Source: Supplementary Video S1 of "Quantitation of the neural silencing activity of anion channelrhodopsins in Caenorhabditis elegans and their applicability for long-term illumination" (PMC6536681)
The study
The authors express GtACR1 or GtACR2, light-gated anion (chloride) channels from the alga Guillardia theta, in the neurons of C. elegans and test what illumination does to the behaviour of freely moving worms.

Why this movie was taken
It is part of the basic test of whether the channels work in worms. Left panel, "ACR1 with ATR"; right panel, "ACR2 with ATR": one transgenic worm each, carrying ACR1-eGFP or ACR2-eGFP under the pan-neuronal F25B3.3 promoter, plus rol-6d, a transgenic marker conferring the Roller phenotype. Both were given all-trans retinal (ATR), the cofactor that rhodopsins need; a companion video shows worms without ATR. The images are greyscale camera views of whole worms; no fluorescence signal is shown. A 10 s light pulse is given: green (520 ± 10 nm, 2.6 × 10⁻³ mW/mm²) for ACR1, blue (460 ± 10 nm, 7.1 × 10⁻³ mW/mm²) for ACR2. A label in each panel gives the light state ("Light OFF" in the first and last frames). The printed clock, apparently in seconds, runs from 00.000 to 20.222. No scale bar is visible.

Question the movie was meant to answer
Does the worms' locomotion differ before, during and after the light pulse, and if so how and how quickly, in each panel?

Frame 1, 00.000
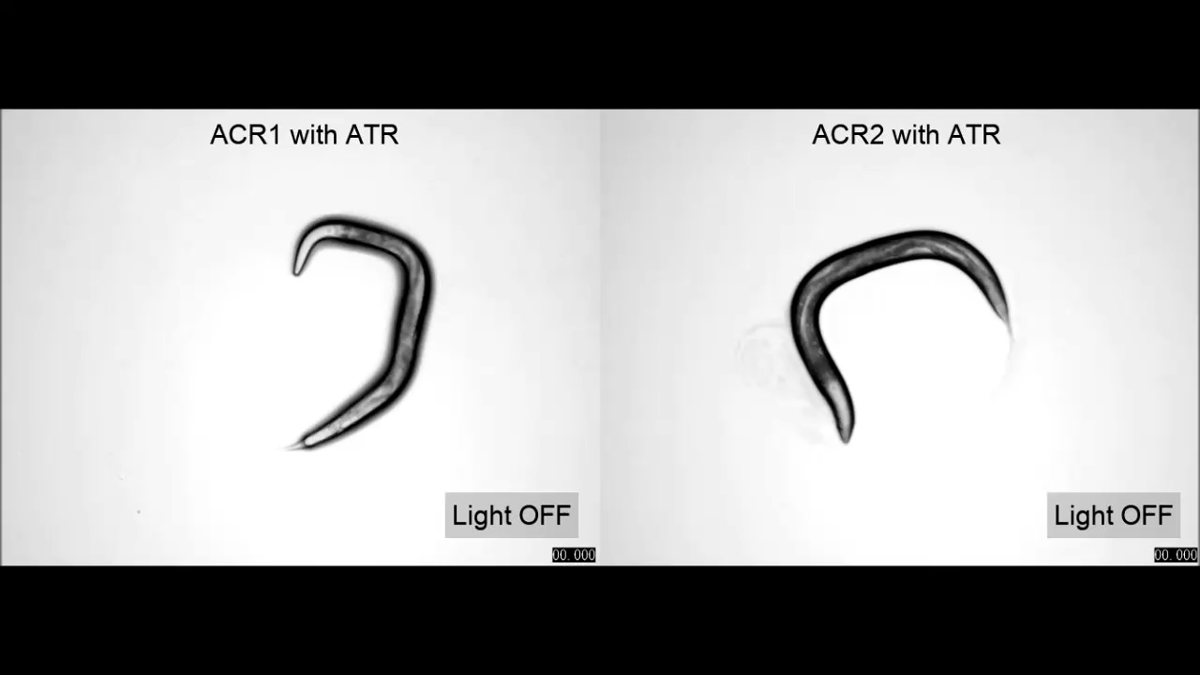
Each worm moves by converting nervous activity into body bends: command interneurons drive motor neurons along the nerve cord, where cholinergic neurons contract body-wall muscle on one side while GABAergic neurons relax the opposite side. The rol-6d collagen marker twists the cuticle, so these animals are known to roll about their long axis and circle rather than trace the usual flat sine wave.

GtACR1 or GtACR2 sits in neurons throughout the body, and dietary ATR supplies the chromophore that worms do not make in sufficient amounts. Light should open the chloride conductance and, if neuronal chloride is low, hyperpolarize or shunt the neurons, cutting the drive to muscle. The muscles themselves should carry no channel, so any loss of movement would probably reflect lost neural command.

The light is off, so the channels should be closed. Both worms hold strong bends: the ACR1 worm curls its head inward, opposite its thin tail spike, and the ACR2 worm arches between its whip-like tail and a blunt head, where the pale pharyngeal region meets the darker intestine. These one-sided curves fit Roller posture and suggest active muscle tone, but a single frame cannot show locomotion; the following frames must establish that baseline.

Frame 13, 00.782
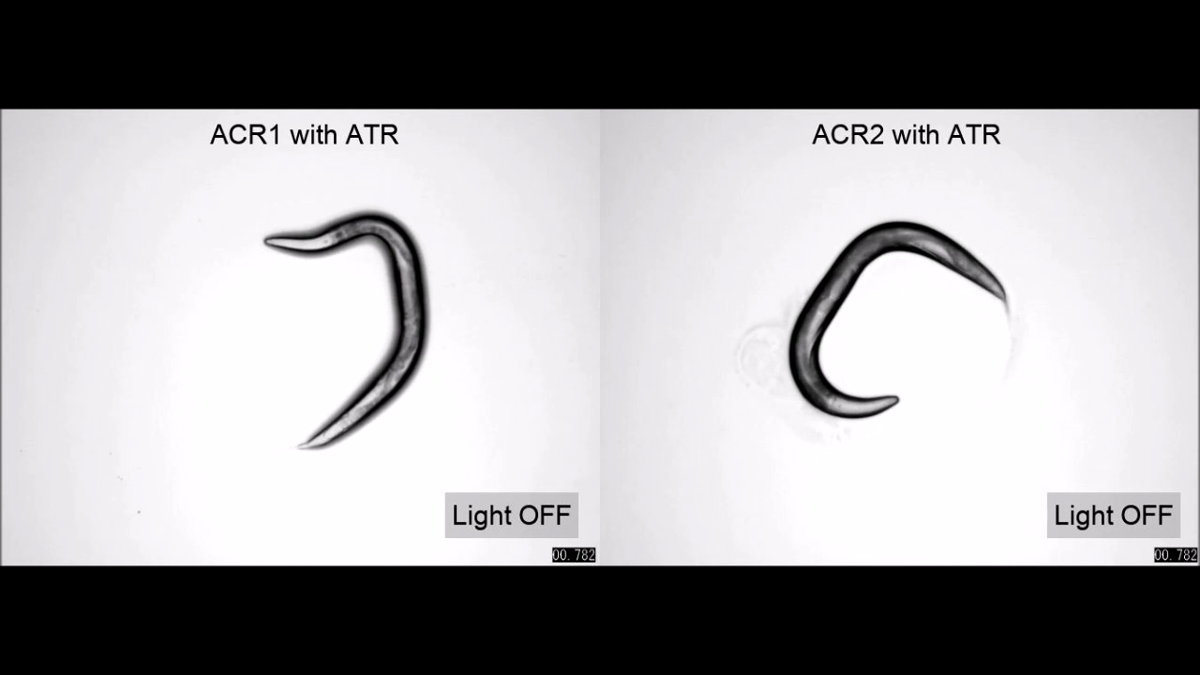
With the light off, both worms are crawling forward on travelling body bends, so their motor circuits are working before the pulse. In the ACR1 worm, the head first curls tighter. From about 0.4 s it swings out and reverses its curvature, while the bends already formed behind it shift tailward. The ACR2 worm curls its head inward, mostly within the first quarter second; its anterior body bend then moves toward mid-body as the bend near the tail flattens.

Head-to-tail propagation is the pattern of forward locomotion, known to require B-type cholinergic motor neurons, which sense the bend in front and pass it rearward (PMC5780042), with GABAergic neurons relaxing the opposite muscle. Both tails follow: the ACR2 worm's advances by almost 5% of body length and the ACR1 worm's by about 2%. The bends run along the body several times faster than that, at roughly a third of a body length per second, so they must slip against the surface.

The curves at time zero were therefore phases of an active wave, not only fixed Roller posture. Reshaping within tenths of a second, with real progress, gives a baseline against which light-induced silencing should be obvious.

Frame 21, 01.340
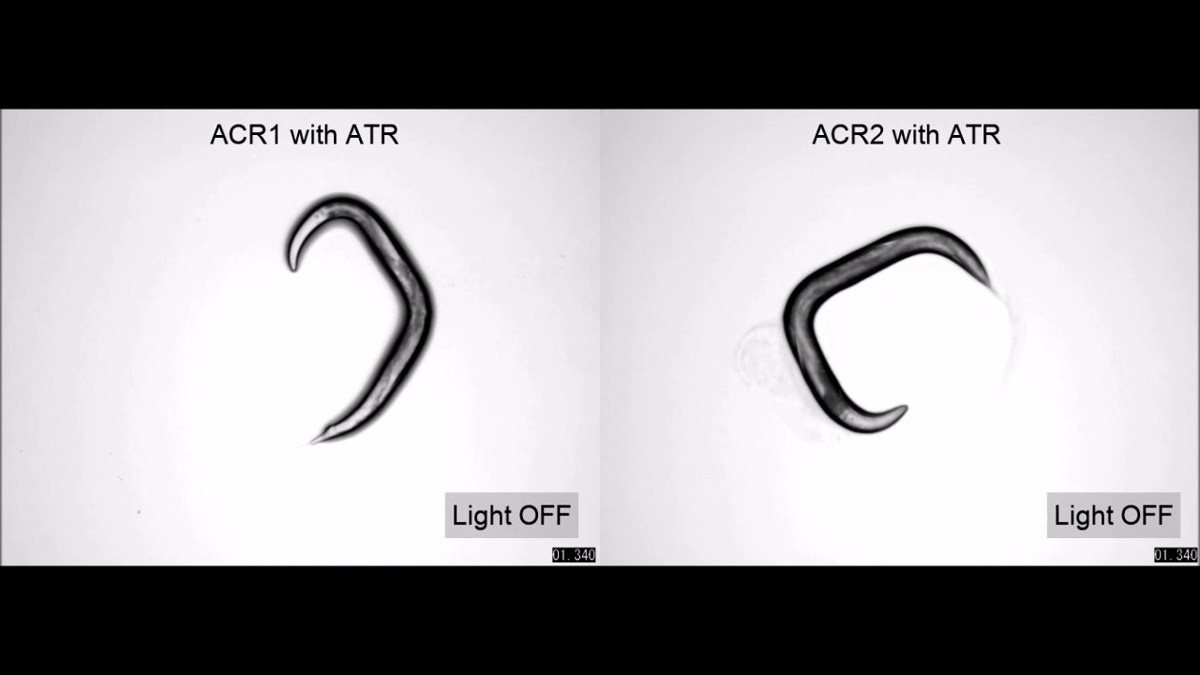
With the light still off, both nervous systems launch a new head bend while the previous one travels tailward. The ACR1 worm swings its extended head back inward, mostly by about 1.1 s, while its anterior bend moves to mid-body. The ACR2 worm first uncurls its head until it is nearly straight, then re-curls it between about 1.1 and 1.3 s; the bend behind moves toward mid-body, and the bend nearer the tail moves rearward and sharpens.

In C. elegans, head motor neurons such as SMD and RMD drive head swings, and B-type motor neurons pass bends along the body. In the ACR1 worm, inward curls peaking near 0.2 s and 0.9 to 1.1 s suggest a cycle of roughly 0.8 s, though two curls give only an estimate.

In both worms, successive bends favour the same side, separated by nearly straight segments, probably reflecting the Roller twist. Each tail is drawn forward again, by about 4% of body length in the ACR1 worm and 6% in the ACR2 worm within half a second, so even these one-sided bends produce steady, if slippery, progress.

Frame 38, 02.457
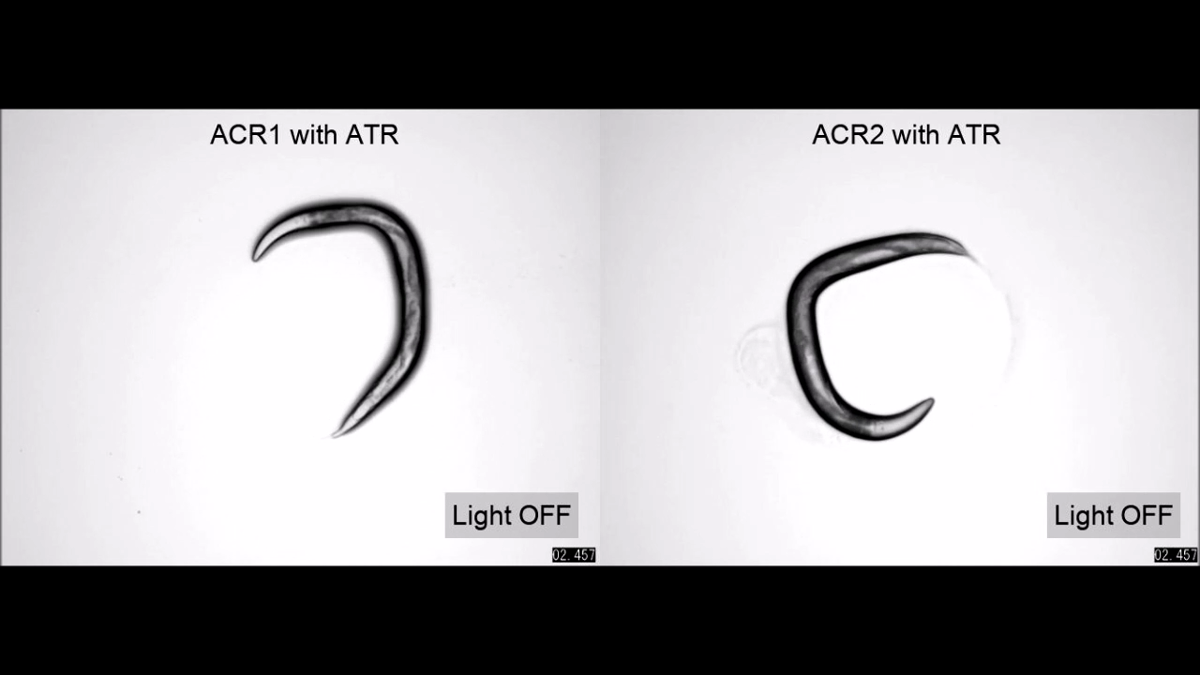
With the light still off, both motor circuits keep cycling, so the pre-pulse rhythm can now be estimated. The ACR1 worm re-hooks its head near 1.8 s, swings it out by 2.3 s and begins curling inward again. With the earlier curls at about 0.2 and 1.1 s, this supports a cycle a little under 0.8 s. The ACR2 worm's head curls outward by about 1.7 s, straightens by 2.0 s and is strongly curled inward again by 2.4 s, suggesting a slower cycle of about 1 s.

In the ACR2 worm, the anterior bend travels to mid-body while the one ahead of it runs into the tail and flattens. The outward head bend, however, leaves only a nearly straight segment behind it. Both sides' muscles are probably activated in turn, with the Roller twist adding a constant one-sided bias.

Both worms keep crawling: in about a second the ACR1 tail advances by some 5% of body length and the ACR2 tail by almost 9%, along curved paths as expected for Rollers. Bend frequency and forward progress can therefore both serve as baselines for judging silencing.

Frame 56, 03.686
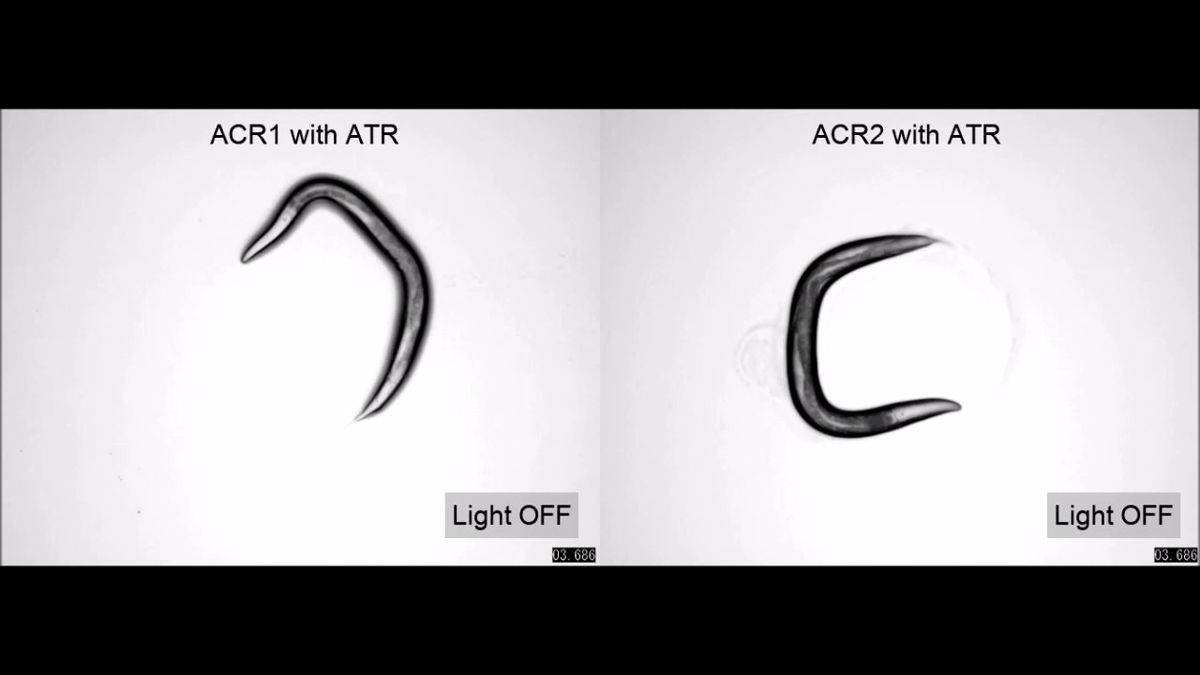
With the light still off, both motor circuits keep sending bends tailward and driving the worms forward, but their head rhythms now differ more clearly. The ACR1 worm opens its head by about 2.7 s, hooks it sharply inward near 3.2 s and swings it slightly outward by 3.7 s. The hook falls roughly 0.7 s after the one beginning at 2.5 s, in line with the earlier estimate, while the previous body bend runs toward the tail and flattens.

The ACR2 worm instead holds its head curled until about 3.0 s, then flicks it outward by 3.5 s. Its outward swings at 1.7 and 3.5 s are about 1.8 s apart, yet bends pass its mid-body near 1.8, 2.6 and 3.6 s, about every 0.9 s. The head thus swings fully outward only on every second body bend, and the lingering curl is not a stalled wave. Head motor neurons probably prolong one phase, perhaps through sensory feedback or the Roller twist. A brief head pause after light-on would therefore not suffice as evidence of silencing in this worm. Both tails are drawn forward by 7 to 8% of body length.

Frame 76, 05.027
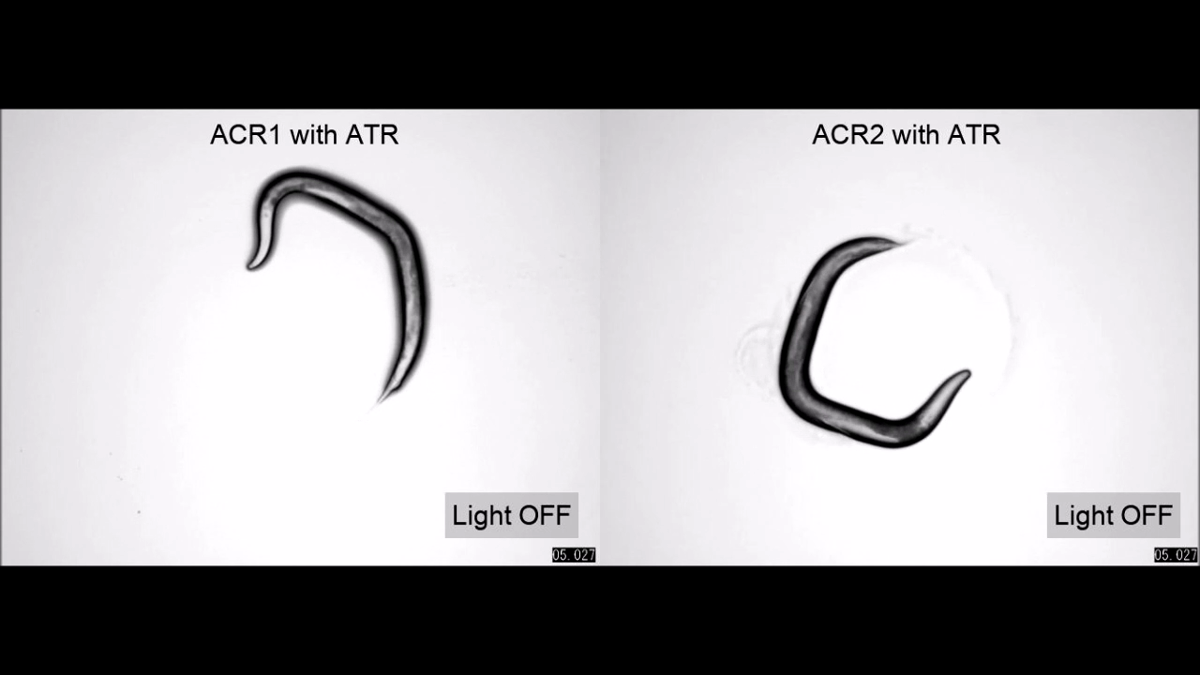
With the light still off, both worms keep propagating bends from head to tail, so their neurons still drive muscle. The ACR1 worm hooks its head inward by 4.1 s, loosens it without a full outward swing, and hooks it again by 4.8 s, consistent with a rhythm of 0.7 to 0.8 s. The head tip then turns outward by 5.0 s while the body bends behind travel tailward.

The ACR2 worm curls its head rapidly between 3.8 and 4.1 s, changes little until about 4.5 s, then forms a tighter curl at 4.8 s as older bends move rearward. Body bends reach the same anterior point at about 3.8 and 4.7 s, so they still recur roughly every 0.9 s while the head varies from swing to swing.

Head motor neurons can thus alter a swing while the cord circuit, probably B-type neurons with proprioceptive coupling, keeps propagating bends. Since the first frame the tails have advanced by about a quarter of a body length in the ACR1 worm and nearly a third in the ACR2 worm. Sustained loss of propagation and progress would therefore be stronger evidence of silencing than a head pause.

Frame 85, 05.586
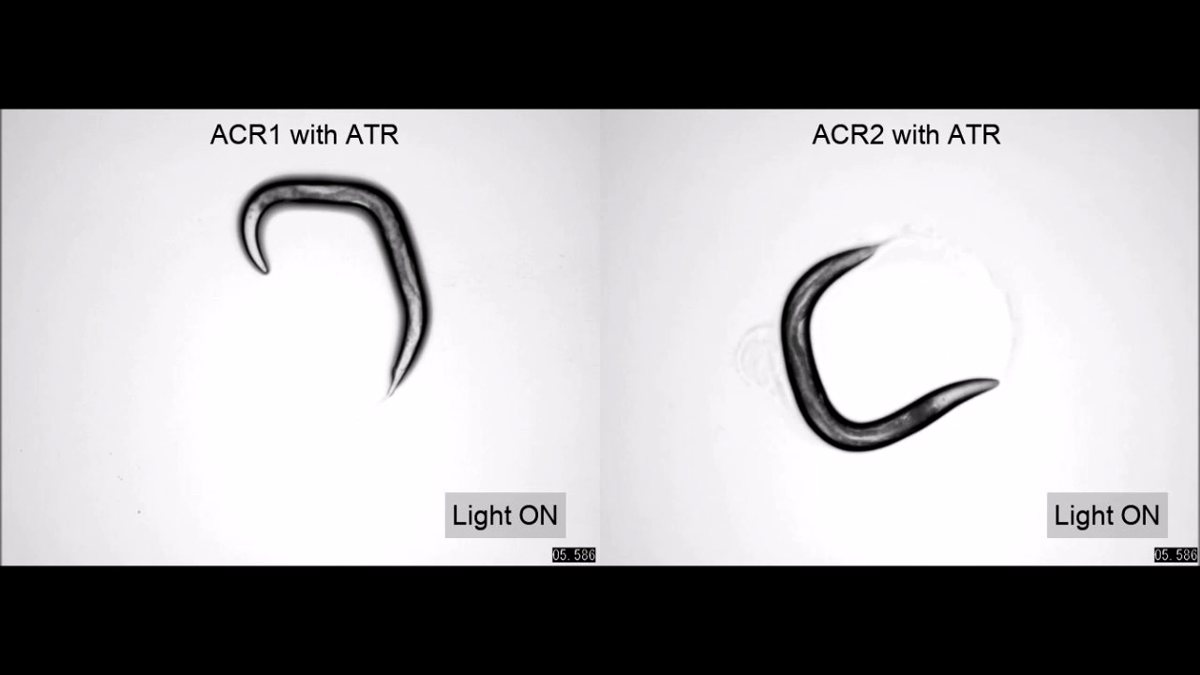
Neither worm is silenced yet. The light label has just switched on, at about 5.4 to 5.5 s, but the illumination of neither worm has visibly changed by 5.6 s, so the pulse may not have reached them and these bends may still be baseline behaviour. The ACR1 worm opens its head by 5.1 s, starts hooking it inward before the label changes and deepens the hook afterwards. The hook arrives on schedule, while the bend behind moves toward mid-body.

The ACR2 worm curls its head briefly and swings it outward by 5.5 s. The tip then straightens by 5.6 s, as the anterior bend broadens and the posterior one shifts tailward and flattens. This softening is most simply an ordinary swing phase. Outward swings near 1.7, 3.5 and 5.5 s extend the pattern of one full outward swing for every second body bend. Both tails advance by a further 3 to 6% of body length.

Once light arrives, chloride conductance still has to build up, more slowly in dim light, and muscle calcium and tension must decay, before posture stops changing.

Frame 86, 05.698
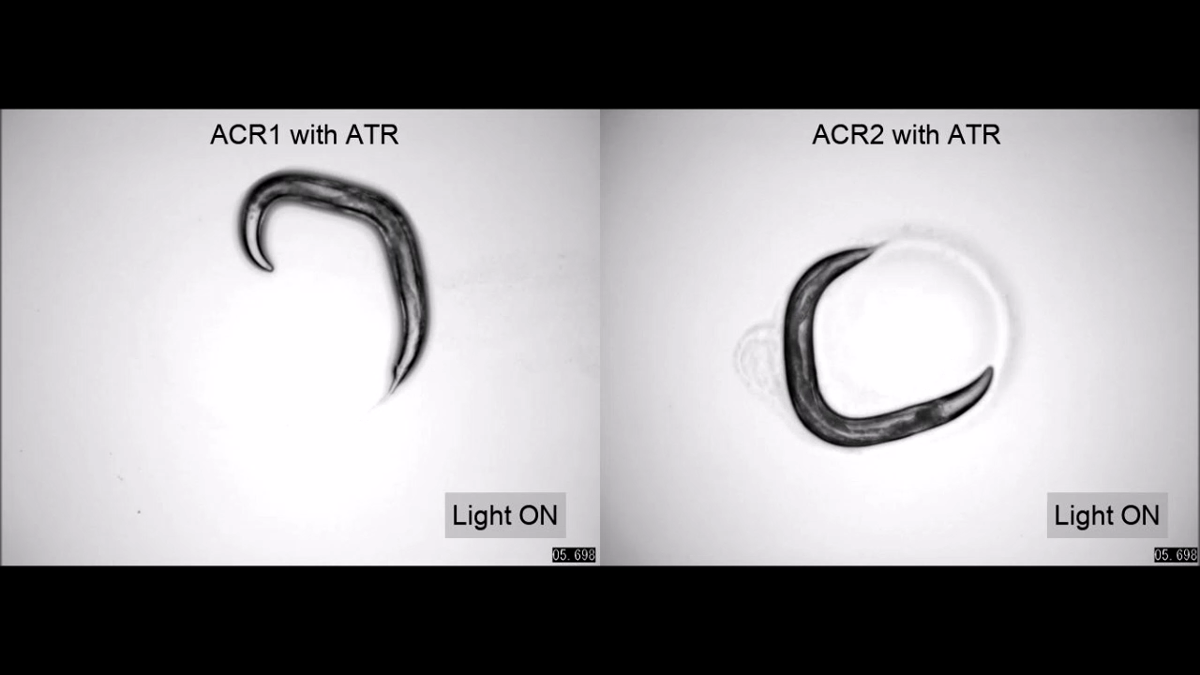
Both worms still have working motor circuits as the pulse takes hold: the illumination visibly changes only between 5.59 and 5.70 s, so they have had at most about 0.1 s of light. The ACR2 worm bends its straightened head inward again within this step, while the bend behind it tightens slightly and the mid-body straightens between that bend and the one nearer the tail. A new head bend most simply means that head motor neurons are still exciting muscle on one side, although elastic recoil toward the Roller bias cannot be excluded.

The ACR1 worm holds its head hook almost unchanged, but its mid-body bend shifts slightly tailward at its usual speed. The still head could be the turning point of a swing or the first slowing; 0.1 s is too short to tell. The paler body edges reflect the changed illumination, not relaxed muscle.

Continued movement so soon does not argue against fast channels. Even if chloride conductance is already rising, muscle would still be spending calcium from earlier input.

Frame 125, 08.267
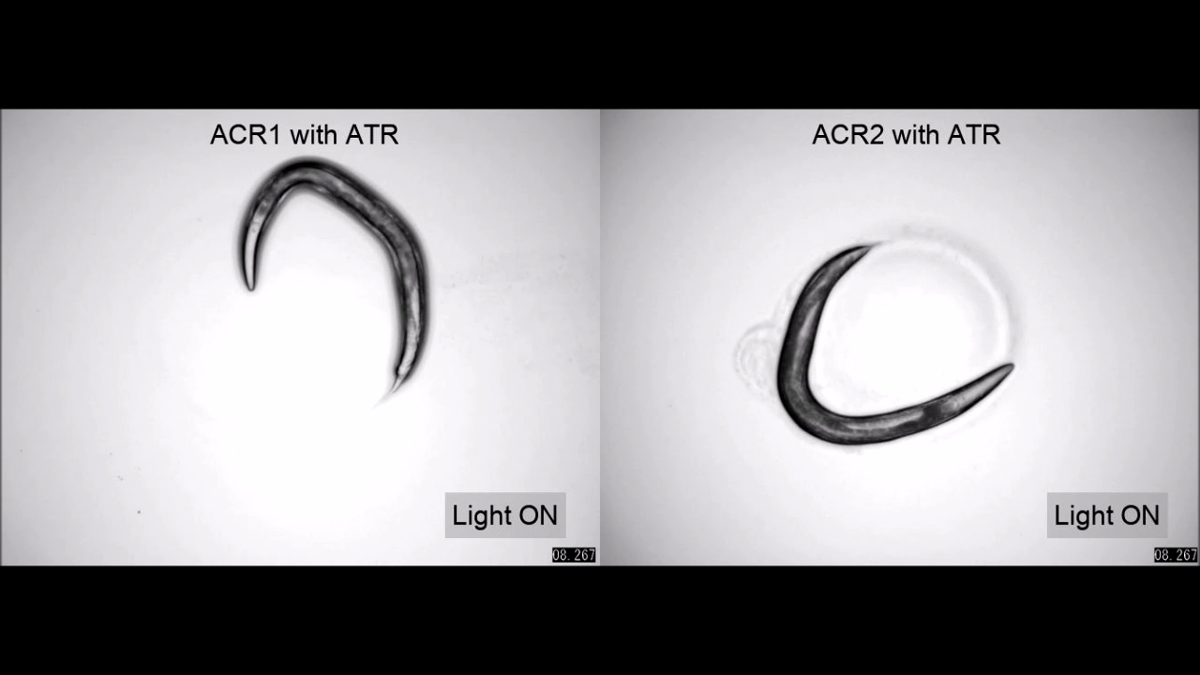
Both nervous systems have now stopped driving locomotion. The ACR1 worm unwinds its head hook by about 6.0 s, and the ACR2 worm's small inward head bend straightens over the same time. Movement falls to about a quarter of its earlier speed within 0.4 s of the change in illumination and is almost gone by 6.6 s. No new bend follows for almost 2 s, longer than the body-bend cycles of about 0.75 s (ACR1) and 0.9 s (ACR2) or the ACR2 worm's 1.8 s head pattern, so this is not a swing pause.

Both bodies also lengthen by about 4 to 5% over the first second and stay long. Stimulating GABA motor neurons is known to lengthen worms by about 4% (PMC6736843), so body-wall muscle has probably relaxed. Opened chloride channels most likely hyperpolarize or shunt the neurons and cut acetylcholine release; the lengthening argues against general excitation. In the ACR2 worm, the bends before and behind mid-body open while the mid-body bend tightens, a slow settling that could mix elastic recoil, drag and residual tone. Blue-light escape was shown at about 1 mW/mm² (PMC12135013), over a hundred times brighter than here. Worms without ATR in the companion video crawl on through the pulse, so light alone is an unlikely cause.

